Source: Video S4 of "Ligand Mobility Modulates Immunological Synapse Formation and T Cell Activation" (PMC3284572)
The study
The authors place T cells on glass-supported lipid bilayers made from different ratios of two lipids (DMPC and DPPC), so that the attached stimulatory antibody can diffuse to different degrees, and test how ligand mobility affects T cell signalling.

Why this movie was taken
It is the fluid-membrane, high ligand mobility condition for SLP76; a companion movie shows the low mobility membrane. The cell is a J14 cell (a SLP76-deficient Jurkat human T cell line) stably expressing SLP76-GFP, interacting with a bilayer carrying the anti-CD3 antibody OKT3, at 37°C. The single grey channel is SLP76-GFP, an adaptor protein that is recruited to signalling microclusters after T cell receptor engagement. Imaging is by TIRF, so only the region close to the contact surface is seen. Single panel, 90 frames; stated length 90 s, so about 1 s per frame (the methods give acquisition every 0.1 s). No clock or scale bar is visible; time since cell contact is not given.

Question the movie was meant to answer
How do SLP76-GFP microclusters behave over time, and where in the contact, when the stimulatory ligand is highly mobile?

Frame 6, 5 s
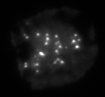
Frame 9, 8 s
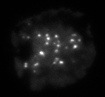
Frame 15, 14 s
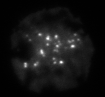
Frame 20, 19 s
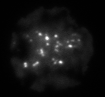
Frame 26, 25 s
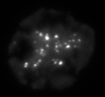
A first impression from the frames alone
The anchored lower-central cluster repeatedly stretches along the same axis, recoils, and finally hands over material. The frames show three stretching episodes at one place: near 2 s (elongated, then split by 5 s), 32–35 s (rod or arch, rounding up by 38–40 s) and about 62–80 s (rod, then arch to the left neighbour, then two similar bodies by 84 s). The long axis and the arch shape are similar each time, and the cluster's position barely changes. The notes treat these as separate events. Inference: a viscoelastic or liquid-like signalling condensate on a fixed anchor, pulled intermittently along a standing actin or membrane structure. The outcome varies between splitting, recoil and transfer, which suggests pulling force and cohesion are closely matched.

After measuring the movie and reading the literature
T-cell signalling cluster repeatedly stretches and splits
One almost stationary bright SLP76 spot in an activated T cell changed shape three times along roughly the same direction: it shed a piece, then stretched, dimmed and became round again, and finally faded into two similar spots without a measurable handover of its lost signal.

SLP76 microclusters are usually followed as points that travel inward. Here one bright cluster stays within about 2 px of one place for 90 s while its internal arrangement changes. The tests that would name a cause, with actin, myosin or vesicle markers, cannot be run on this single channel, so mechanism is untested.

The reader's three shape changes are real, 3 of 3 at this cluster, but they are different events. In the first the body lengthens to about five pixels and sheds a fragment that can be followed for eight seconds. Summed amplitude over the split is approximately conserved, 213 to 280 units. In the second, at 32-38 s, the cluster becomes a rod and arch, loses 30% of its signal and rounds up again. The loss from the right body appears in all 12 analysis settings and is not gained by the neighbour, while background and other clusters do not follow. In the third, two similar bodies result mainly because the right one fades. Raw signal on the left is unchanged from frame 76 to 82, and the fitted gain depends on the settings. "Hands over material" is therefore not shown; an earlier estimate of mine that favoured partial transfer did not survive this test.

The axes are similar, within about 20 degrees for the chain and more scattered for the bright core, but the resting arrangement has the same angle. That makes the shared axis weak evidence for repeated pulling along a track. Drifting neighbours alone are unlikely, given the three-in-a-row fit, the falling anchor and the tracked fragment.

Elsewhere, another cluster in this cell elongates and breaks up, and one in the low-mobility SLP76 movie forms a rod, rounds up within three seconds and later divides. Of five elongation events chosen by eye at three clusters in two cells, recoil is seen in two and a clear reversible dimming in one. So stretching is not unique to mobile ligand, and dimming on stretch is not a rule.

I favour a composite assembly drawn apart, with exchange or axial motion of SLP76. Vesicle fission and fusion is a close rival: the source paper cites evidence for vesicle association, and microclusters brighten when vesicles arrive. Liquid behaviour, and force closely matched to cohesion, remain untested.

The source paper plots tracks from what appears to be this cell, but I found no mention of shape. The nearest opened work shows LAT condensates elongating along actin in vitro. What is left is a modest single-cluster example. Two-colour, unsaturated imaging with actin and a vesicle marker would decide between the readings.

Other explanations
1. Vesicle or endosome cargo at or under the contact, with fission, fusion and axial motion, 33%. For: local reversible dimming with steady background; the source says there is evidence that SLP76 clusters are vesicle-associated; microcluster LAT and SLP-76 brighten with VAMP7 vesicle arrival and VAMP7 vesicles merge and split. Against: near-fixed anchor; no marker. Can coexist with pulling.
2. Independent neighbours drifting past an unchanged round cluster, 10%. Against: three PSFs in a row at frame 4, anchor PSF falling 277 to about 160, fragment leaving the body. For: an apex neighbour is nearly always present and biases the axis.
3. Binding and unbinding at fixed sites without pulling, 5%. For: non-conserved signal in episodes 2 and 3. Against: moving fragment in episode 1.
4. Focus, drift or broad membrane lift, 2%. Against: other sites and local background do not dip at frame 35.

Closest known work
Nearest: PMC6624021 (opened, passages): LAT condensates elongate along actin and are moved by actomyosin in reconstitution. Same: pathway and elongation. Differs: in the passages read, elongation is in vitro and not a repeated stretch and recoil at one site in a cell.
PMC5964120 (opened, passages): LAT/SLP-76 microclusters brighten as VAMP7 vesicles arrive; vesicles fuse and split. Same: fluctuating brightness, merging, splitting. Differs: not tied to repeated stretching.
PMC6336795 (opened, passages): fast SLP-76 loss from microclusters, actin pulling offered as one cause. Differs: no stretching in the passages read.
PMC12936205 (opened, few passages): microclusters move outward as well as inward, guided by actin waves; no splitting hit.
PMC3795252, PMC3275606: abstracts only.
Left as new: the live single-cluster sequence of split, then stretch, dimming and rounding, at one site; n = 1 cluster.

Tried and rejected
Handover by brightness: first reported by me as +63 left against -157 right; rejected because raw windows show no left gain at frames 76-82 and the fitted gain depends on settings.
Strain-dimming rule: in episode 1 the window signal falls only about 7%; the S3 rod loses about 8% (7068 to 6485); the central cluster declines steadily 4701 to 3958 with no recovery; episode 3 fades without recovery; correlation of signal and width over frames 24-48 is 0.04.
Dip size as unique: deepest dip is 28% here but 27% at the 'right' site, frame 18, where clusters cross the window; seven other sites 10-19%.
Fixed-window moments alone: contaminated by neighbours and saturation. Exact conservation in episode 1: not held, range 213-280 over frames 1-8. Common axis as evidence of repeated pulling: weak, since resting shape gives the same angle. Repeat interval: untestable with three episodes.

